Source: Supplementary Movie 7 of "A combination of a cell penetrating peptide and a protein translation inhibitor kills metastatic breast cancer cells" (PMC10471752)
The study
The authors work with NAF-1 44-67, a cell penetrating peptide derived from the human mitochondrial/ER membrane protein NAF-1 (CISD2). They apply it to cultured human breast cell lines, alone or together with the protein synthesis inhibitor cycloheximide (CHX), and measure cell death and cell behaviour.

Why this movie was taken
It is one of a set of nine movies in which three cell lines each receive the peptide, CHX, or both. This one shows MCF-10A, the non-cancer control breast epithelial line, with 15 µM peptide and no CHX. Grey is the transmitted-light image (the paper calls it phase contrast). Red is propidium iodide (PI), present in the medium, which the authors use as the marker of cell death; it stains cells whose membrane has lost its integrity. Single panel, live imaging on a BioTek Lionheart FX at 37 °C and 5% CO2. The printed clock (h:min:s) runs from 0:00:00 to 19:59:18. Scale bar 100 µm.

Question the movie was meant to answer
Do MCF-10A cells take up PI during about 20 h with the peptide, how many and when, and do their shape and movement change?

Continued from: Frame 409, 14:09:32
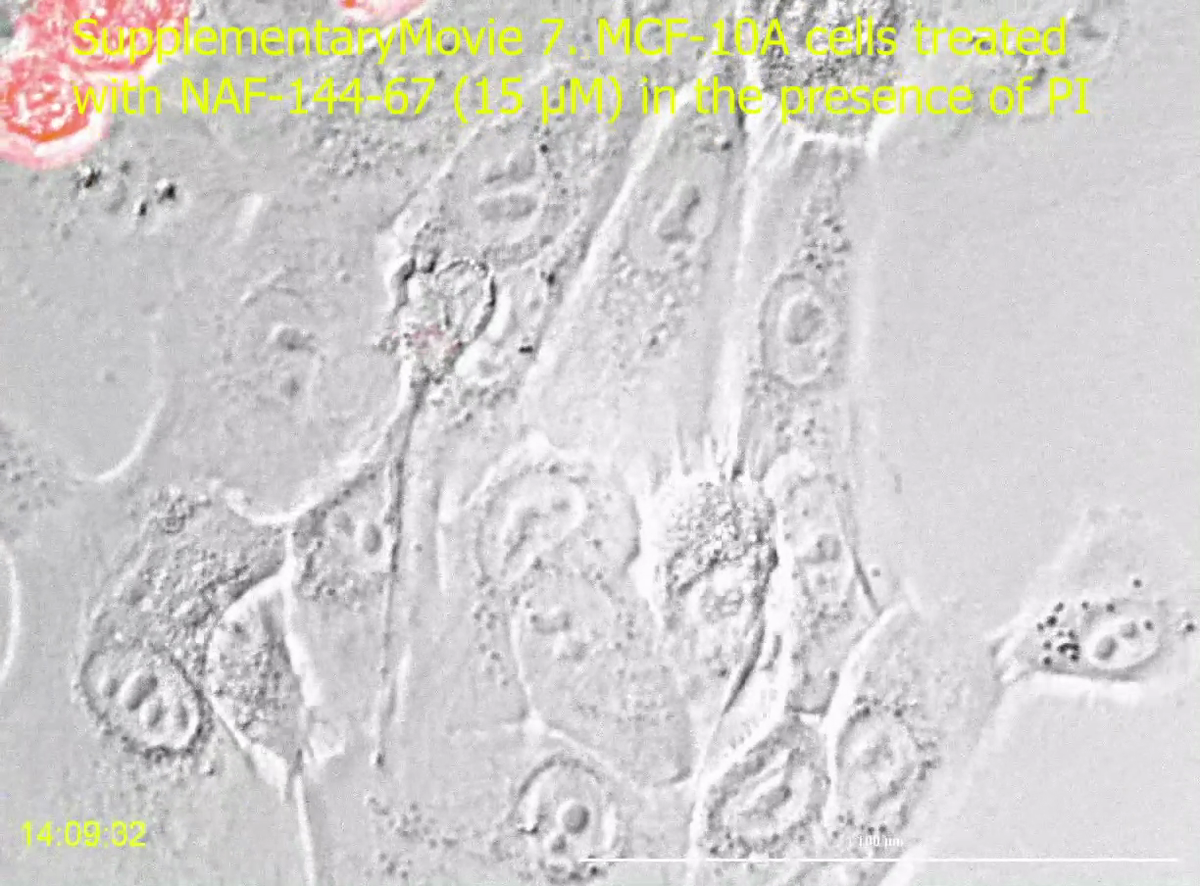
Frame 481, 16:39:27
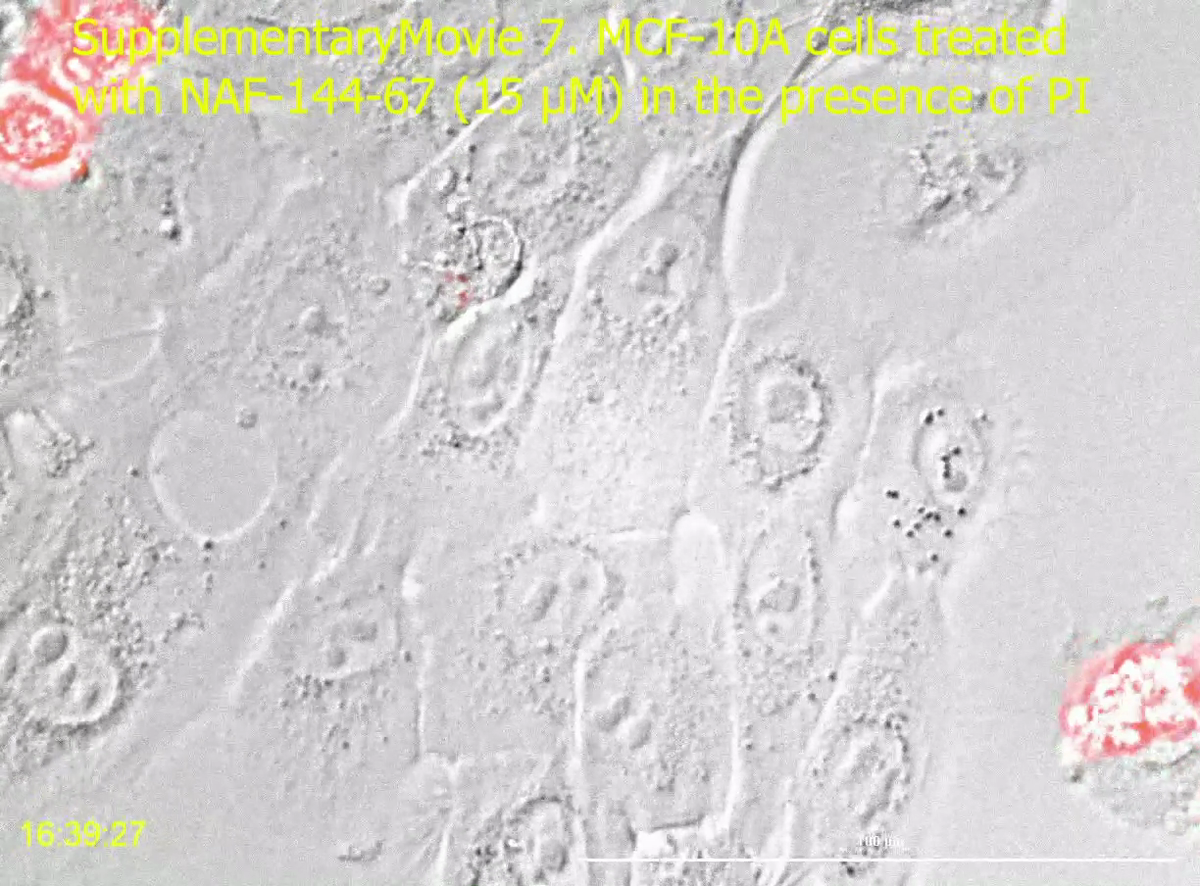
The MCF-10A sheet is closing one gap and gaining a newcomer. The granular cell crawls about 45 µm further down to the lower border, still without PI-positive staining where visible, so migration fits better than early injury. Its departure leaves a smooth-rimmed gap, largest around 15:24; a neighbour then spreads into it, reducing it to about 8 by 15 µm. Lamellipodial crawling, perhaps helped by a contractile rim, could close it. Farther left, a taut cord disappears after 15:49 beside a rounded pocket, suggesting released or redistributed tension.

The compact cell with dark granules migrates about 40 µm toward the sheet. It meets the cell below, then spreads a lamella against the sheet's edge and stays. Another migrating cell turned away from this sheet hours earlier, so contact here can end in attachment or in repulsion, but not, as far as I can see, in the same cell.

A new PI-positive body enters at lower right by 15:49 behind a thin lamella-like edge and moves about 25 µm upward beside granular PI-negative material, perhaps carried by a living cell. It arrives positive, so its breach time is unknown; I see no attached cell converting to PI-positive in this interval.

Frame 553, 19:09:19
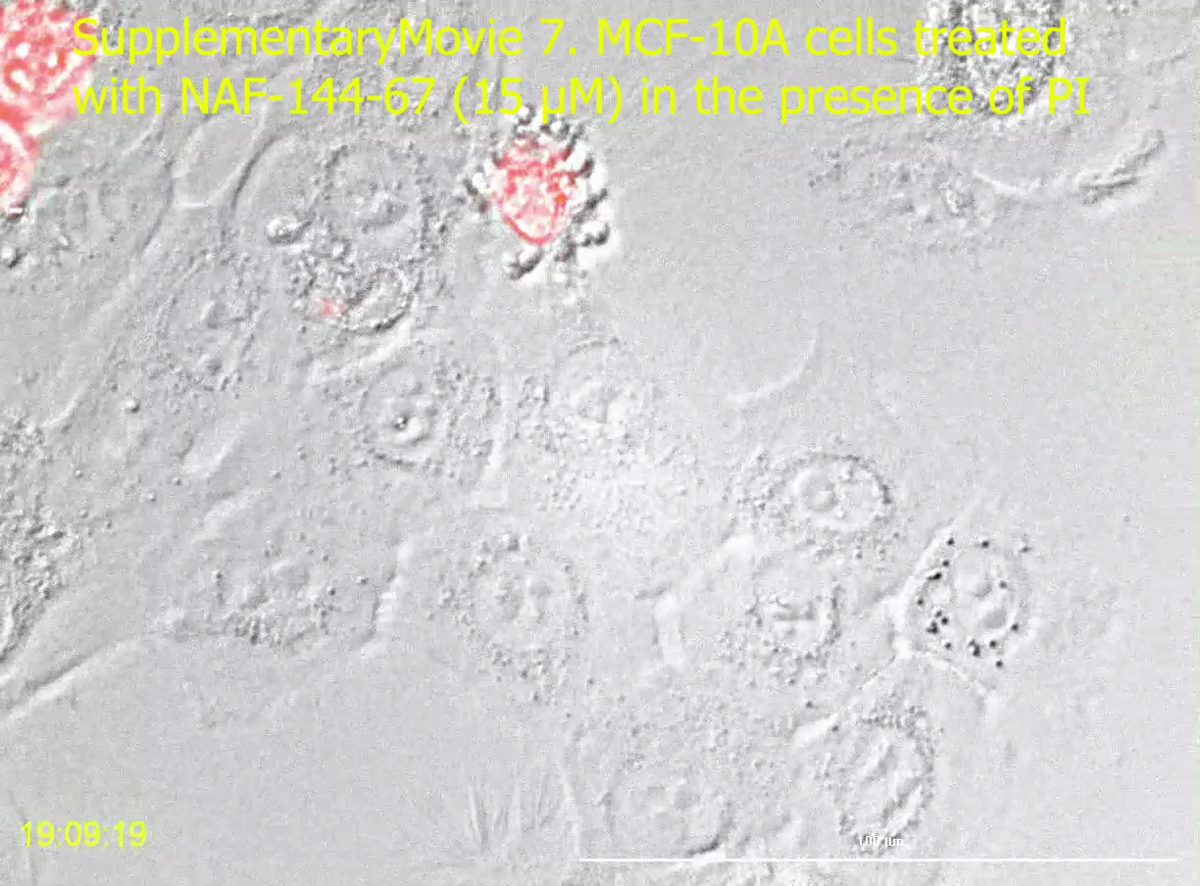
An MCF-10A cell in the upper edge of the sheet has just died in view. Until 18:36 the part in view is thin, spread and PI-negative. Within about 5 min it draws in, leaving taut straps to its sides and retraction fibres below, and gathers into a small dark sphere. PI first shows on one flank of that sphere at 18:44, then fills it as blebs crowd the rim, and by 19:09 the PI-positive core is about 15 µm wide. Collapse and barrier loss lie minutes apart, so a lytic death is possible, or an apoptotic one seen late; nothing labels the pathway. The straps and fibres show that it was attached, which argues against a corpse rolling in. The nuclei I can follow beside it stay PI-negative, so the failure is confined to this cell.

The PI speck and its vacuole-like ring travel about 20 µm with a neighbouring PI-negative nucleus, strengthening the engulfment reading. The lower-right PI-positive body moves about 80 µm upward and leaves by about 18:44, so PI counts here partly reflect traffic.

Living cells close the left pocket by about 18:19, while a gap opens below along a smooth, probably contractile border. The dark-granule cell retracts its fan and moves about 20 µm down, still joined to neighbours, so motility persists at 19 h.

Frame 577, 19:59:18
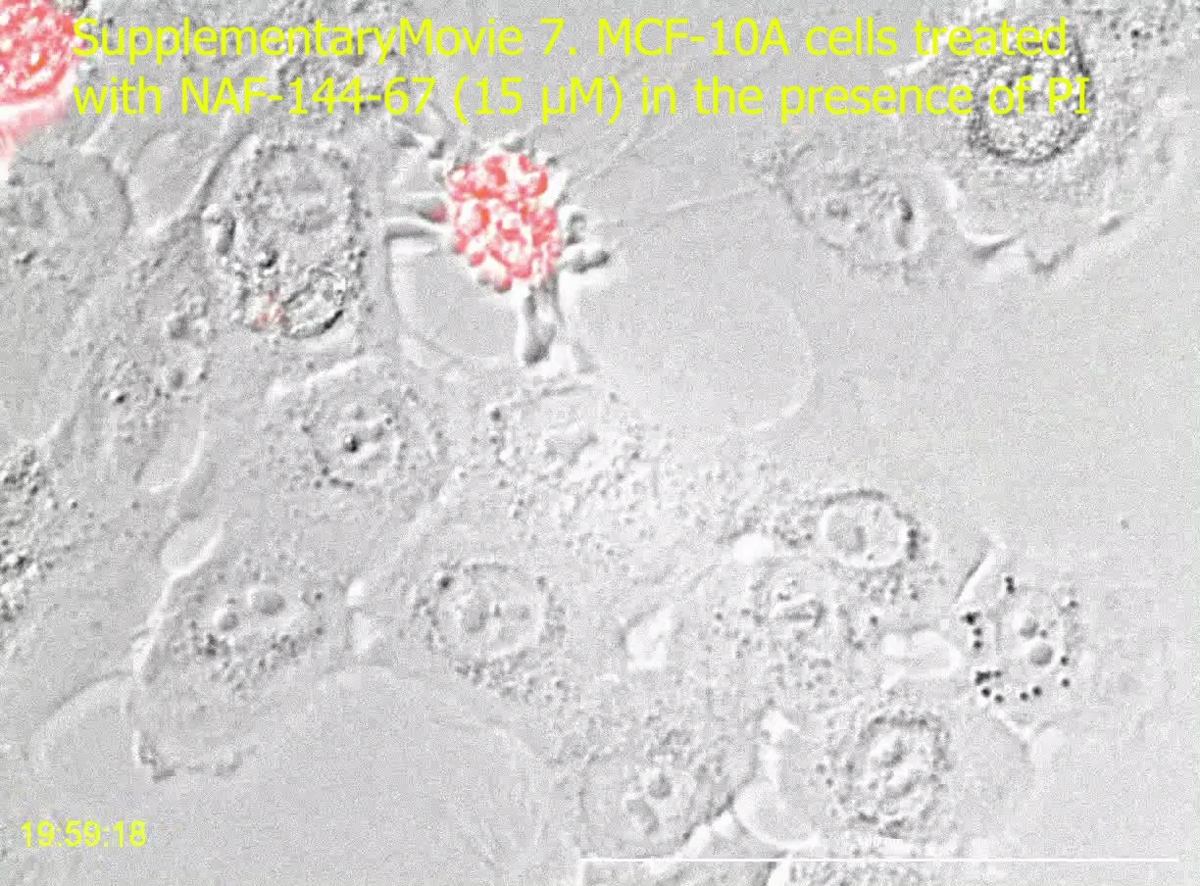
The newly dead cell is still anchored among living MCF-10A cells, and the sheet is moving apart around it. Its core shifts only about 7 µm but its PI-positive area grows about 1.7-fold, so dye is probably still reaching nucleic acids as the remains loosen and flatten. Its round blebs become thick finger-like projections and stalks running to neighbours, and a smooth-rimmed, probably cell-free pocket about 20 µm wide opens beside it. Remaining adhesions are probably being stretched as neighbours pull away, since organised shape control by a leaky cell is unlikely. The neighbours have neither extruded nor covered it within the hour.

Nuclei to its left move about 10 µm left, and those near the dark-granule cell about 10 µm the opposite way, so the sheet is being stretched by opposing traction. Below, a ragged lamella replaces a taut border after 19:34. The PI speck, ring and nucleus still travel together, consistent with engulfment.

By about 20 h most attached cells still exclude PI, spread and migrate, yet one attached cell has clearly died in view. The untreated companion movie also contains an attached cell that turns PI-positive, so these few deaths cannot be credited to the peptide.

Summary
MCF-10A cells move by balancing actin-driven protrusion, actomyosin contraction and adhesion to the dish and to neighbours; PI enters only when the plasma membrane fails. The cells start thinly spread at 0:00. Between about 5 and 20 min many pull in their margins, leaving retraction fibres, while their nuclei stay PI-negative. Untreated MCF-10A cells in the paper's companion movie do the same, so the peptide is not needed for this. Protrusion is visible again by 20 min, and by 45 min cells migrate and respread. By 4 to 6.5 h lamellae have covered several gaps and formed a more continuous sheet. From about 8 h cells stream in different directions, so the sheet repeatedly tears and reseals. One cell turns back on contact at 11 to 12 h, while a different, dark-granule cell attaches by 16:39. A blebbed cell at the top border takes up PI from 4:54, and a spread cell in the sheet's upper edge rounds up, blebs and takes up PI from 18:44. At 19:59 the other cells around it are still spread, motile and PI-negative. Contraction and adhesion release probably drive the shape changes, but no molecule was labelled to show it.

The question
Most MCF-10A cells exclude PI for 20 h, but not all. About five nucleus-sized or larger PI-positive bodies appear. Two convert in view: the blebbed cell at the top border (PI-negative at 4:30, positive from 4:54) and the edge cell (spread at 18:36, PI from 18:44; frames 19:09:19 and 19:59:18). At least two at top left (from about 7:15; frame 14:09:32) and a travelling one (15:49 to about 18:44) arrive already positive, so their breach times are unknown, and some could be counted twice. Shape and movement clearly change: early contraction (0:00:00 versus 0:19:58), then respreading and migration. The untreated companion movie shows both the early contraction and an attached cell that blebs and fills with PI (6:22 to 6:42). Neither can therefore be credited to the peptide, although single fields are too small to compare death rates.

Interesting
1. Many cells contract within 20 min, then recover, with and without peptide. Handling, warming or illumination at the start is the likely cause, perhaps through calcium or Rho. I am confident of the contraction and that the peptide is not required, not of the trigger. A longer equilibration before imaging, dark controls, calcium imaging and ROCK inhibition would separate these.

2. A PI-positive speck stays beside a vacuole-like ring from about 8:35 and travels with a PI-negative nucleus, so a living cell may have engulfed a dead fragment. I am moderately sure they travel together, less sure of engulfment. Membrane and lysosome dyes with confocal sections, plus phagocytosis inhibitors, would test it.

3. The edge cell goes from spread to a PI-positive, blebbing body in about 10 min, then stays tethered while its blebs become finger-like stalks and a pocket opens beside it. I am confident that it died in view and was attached, unsure whether the death was lytic or late apoptotic, and unsure why. Faster imaging with a caspase reporter, a mitochondrial potential dye and labelled actin and E-cadherin would show the order of events.

